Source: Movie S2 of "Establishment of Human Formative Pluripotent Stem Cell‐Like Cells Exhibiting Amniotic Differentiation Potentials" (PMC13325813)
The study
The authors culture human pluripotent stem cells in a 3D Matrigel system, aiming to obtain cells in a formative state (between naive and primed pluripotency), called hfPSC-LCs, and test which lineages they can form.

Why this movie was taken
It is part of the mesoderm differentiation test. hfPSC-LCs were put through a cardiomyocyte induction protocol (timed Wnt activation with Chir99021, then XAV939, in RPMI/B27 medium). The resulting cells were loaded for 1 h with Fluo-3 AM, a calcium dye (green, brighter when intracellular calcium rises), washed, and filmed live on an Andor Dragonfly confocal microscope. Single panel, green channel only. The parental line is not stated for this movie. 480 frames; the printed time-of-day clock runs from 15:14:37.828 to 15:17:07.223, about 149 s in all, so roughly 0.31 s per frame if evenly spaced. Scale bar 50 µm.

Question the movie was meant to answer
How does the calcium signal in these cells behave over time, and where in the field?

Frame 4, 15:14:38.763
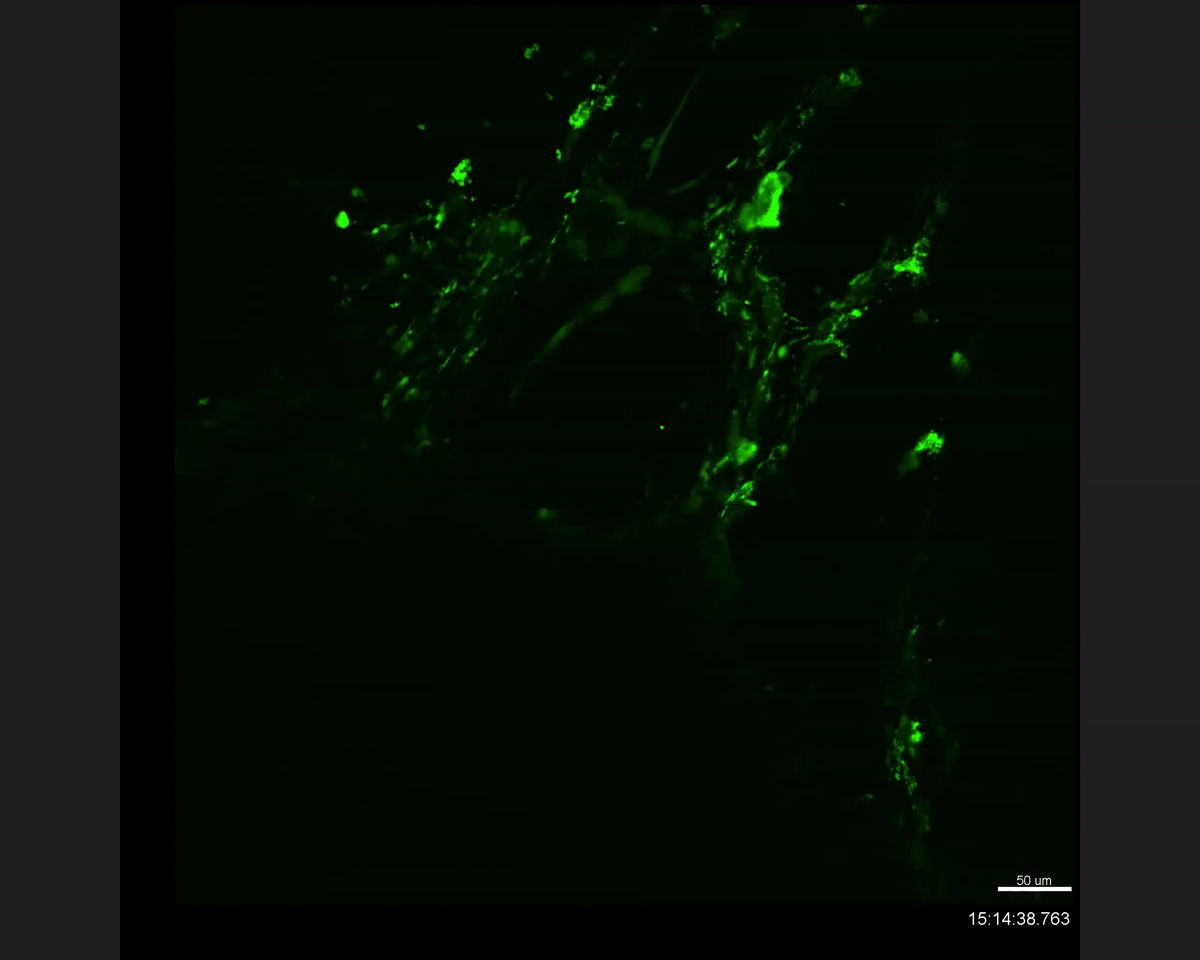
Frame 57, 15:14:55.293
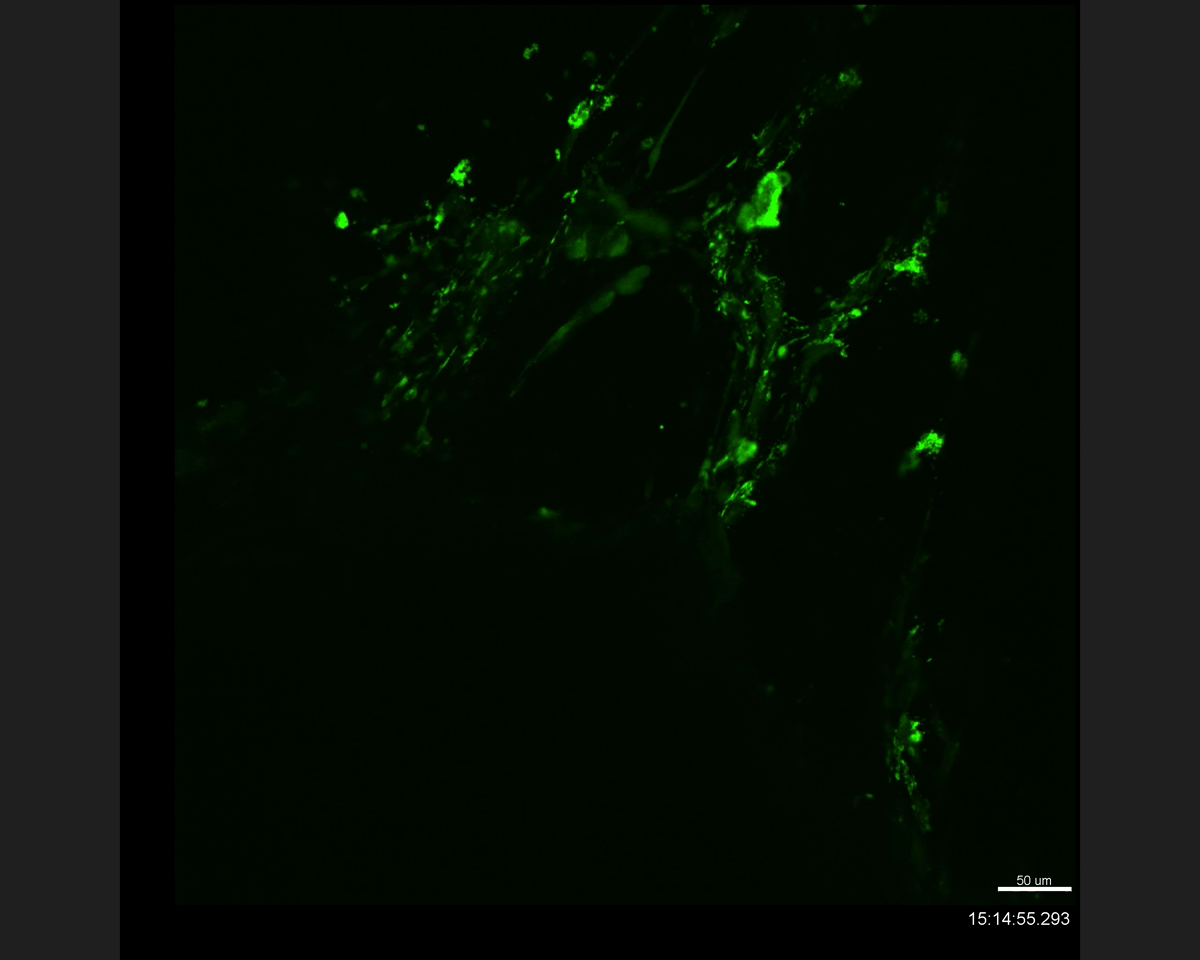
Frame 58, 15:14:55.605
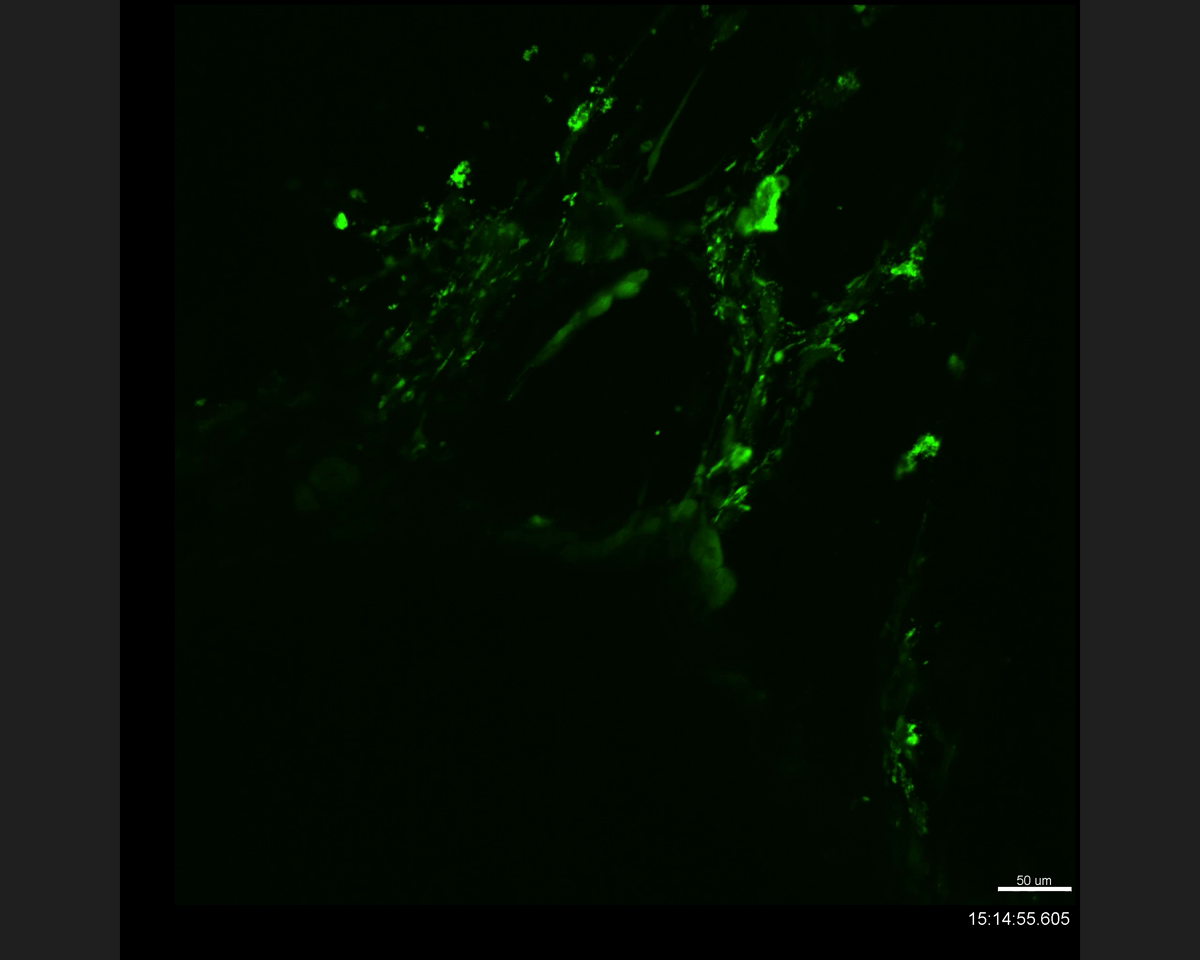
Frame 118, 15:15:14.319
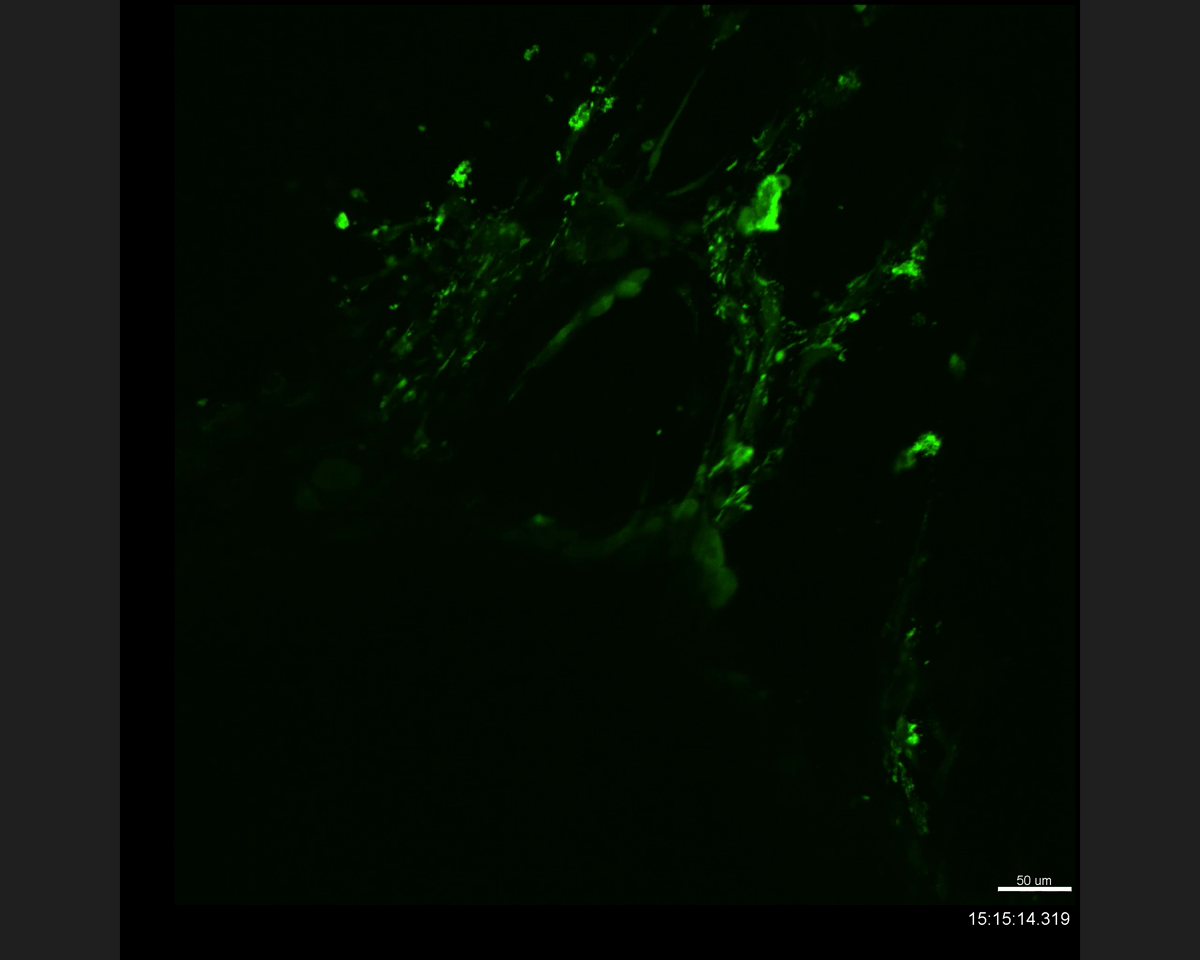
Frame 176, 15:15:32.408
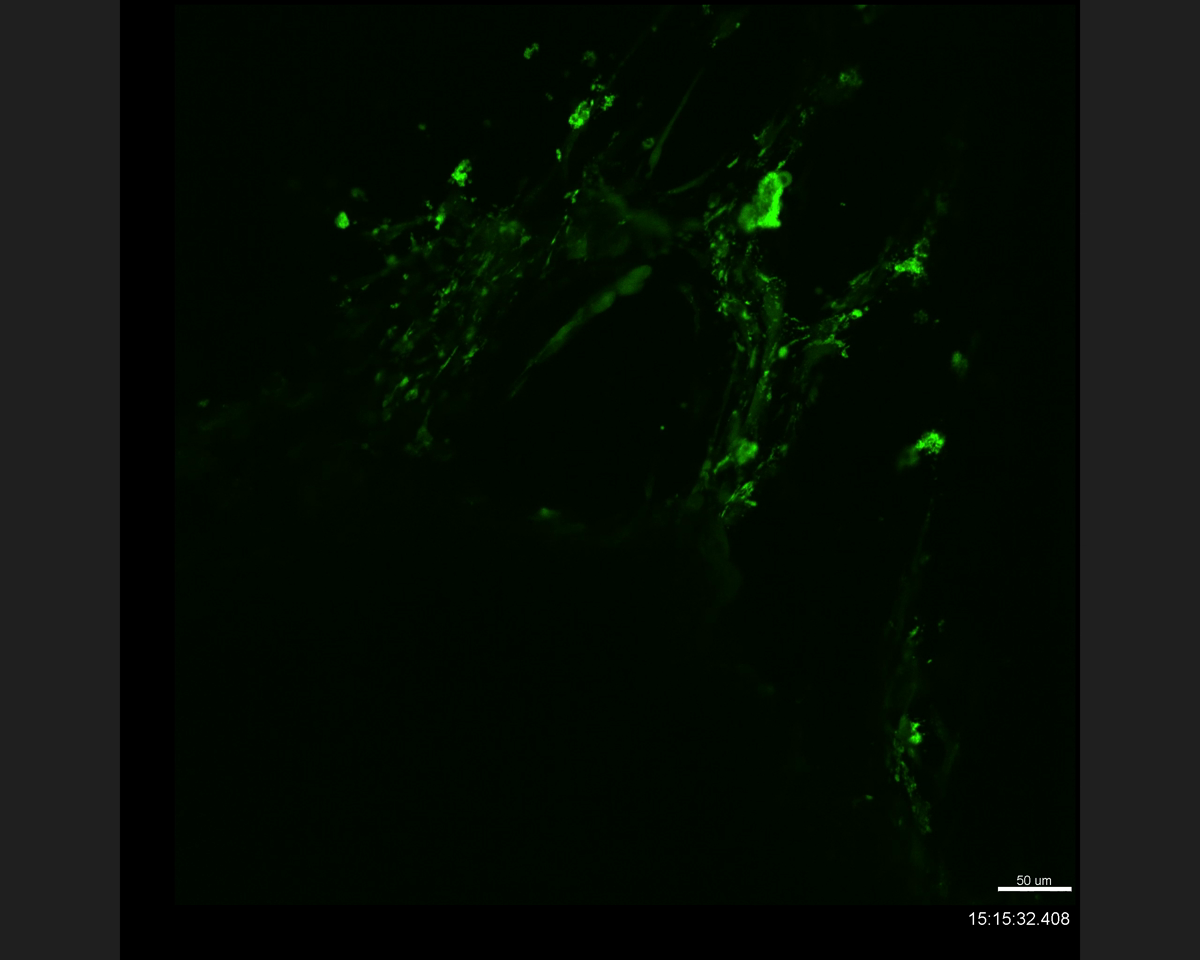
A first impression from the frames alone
Arc, foot and strand seem pulled the same way on each beat, so the main contracting cells may be outside the imaged strands. If the arc simply shortened, its two ends should approach each other. In frames 57 to 58, 176 to 177 and 283 to 284, the grain at the arc's edge, the foot and the clump low in the strand all appear to shift together, away from the upper strand and down past the arc. The shift fades with distance. This suggests a contractile mass beside or below the visible cells, poorly loaded with dye or out of focus, with the arc and foot carried along or contracting with it. The notes treat the arc as the likely source. Directions are judged by eye from a few frames.

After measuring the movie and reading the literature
Glowing strands are dragged toward a dark area
On each of 55 measured slow beats of this heart-cell culture, the glowing arc and strand are pulled toward a dark area while the arc itself does not shorten from end to end, so the main contraction probably happens in that dark area, where this movie cannot see it.

What is not shown comes first. The presumed contracting mass is in a dark area where nothing can be tracked and no calcium rise was detected. Its contraction is inferred.

What is seen is firm within this one field. The arc and foot flash 56 times. In 55 of 55 tracked beats the arc ends and low strand jump left and down, as does the foot in 52 of 53. On the 33 stronger beats the arc moves about 7 um and the upper strand 3 um. Rest frames show almost no shift.

The first reader proposed a test: if the arc drives the motion by shortening, its ends should approach. Over 33 beats the end-to-end change is -0.11%, with beats on both sides of zero; a synthetic 1% shortening is recovered as -1.01%. The contour through the arc's middle, a noisy measure, gives no shortening either. Three pairs of landmarks outside stretch in 33 of 33 beats by 0.4 to 1.6%. So the visible strand behaves largely as tissue pulled along its length. Not everything stretches: arc to foot, low to mid strand and far left to arc shorten by 0.3 to 0.6%.

Where is the pull? Flashing cells lie along a curved border around the dark lower-left area, and tissue on the right aims inside it. In brightfield Movie S1, another field, surround moves toward a thick dark core in 6 of 6 beats. A similar colony here, with arc and foot at its edge, is the simplest reading, about 0.65. Against a single source, left tissue aims elsewhere and the far-left cells move up in 42 of 55 beats. Contraction of the foot, contraction across the arc, or a ring-like rim remain open. Since the arc and foot flash on these beats, they may contract too.

The spindle that Fig S8B circles is not tied to these beats: 40 of 103 of its peaks coincide, near chance, and it does not measurably shorten in 45 isolated beats. That figure appears to crop away the arc and foot. This is one cell in one movie, and its reason is untested.

Separating contractile centres from passively moved neighbours, with a stretched halo, is established (PMC5583397). This is a new instance, not a new principle; the source text and figures I opened do not report it. Brightfield, a z-stack and troponin staining of the same field would decide.

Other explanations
1. Arc or foot is the main motor (0.12). Needs shortening of the arc: end to end -0.11%, contour not shorter. Not excluded: contraction across its width, or in the foot (arc right end to foot: 15 of 32 shorten, 14 lengthen; uninformative).
2. Ring-like contraction of the rim round an inert core (0.15). For: calcium is seen only in the rim. Against: arc chord and contour do not shorten. Only part of the rim is visible, so weakly tested.
3. Jitter, focus or flash bias (under 0.02). Against: shift falls from 7 um to about 1 um across the field, beat-locked, non-flashing specks move too. Some out-of-plane motion may add to the strains; not testable in one plane.
4. The spindle or left-edge cells do the pulling (0.03). Against: isolated beats (45 spindle, 37 left-edge) go with shifts of 0.7 px or less. Spindle length changes 0.03% at its peak (IQR -0.28 to 0.27, n=45), so under about 0.3% would be missed.
5. More than one of these together makes up the rest.

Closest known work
Nearest: PMC5583397 (opened). Optical flow in iPSC-cardiomyocyte cultures separates contractile centres from passively moved cells, centres often do not coincide with the largest displacement, and a stretched halo surrounds an adherent core. Same: the principle and the halo. Left as new: only this instance, in a calcium movie where the presumed centre is dark and the paper's figure omits the moving border.
PMC5754453 (opened): motion measured from calcium video; supports the method. 
PMC10643565 (opened): 3D cluster contraction; one focal plane is not optimal for thick samples.
PMC8178324, PMC7511828 (search results only): synchronised clusters; motion vectors in sheets.

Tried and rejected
One convergence point for the field: rejected. Calcium glow in the dark area: none found, while the same map shows the rim. Local strain near the arc: too few patches, replaced by landmark distances with a synthetic control that lacks the flash brightness change. Arc contour: middle segments too noisy for local strain (segment IQR up to 60%). Beat amplitude vs interval: rho 0.08; vs fast-cell phase: no clear pattern; vs how the peak splits between frames: rho -0.64, so amplitude is partly a sampling effect. Calcium-motion order: unresolved. Dropped from my first version: that left-edge and spindle cells form one 'fast class', and that every border spot flashes on every beat.

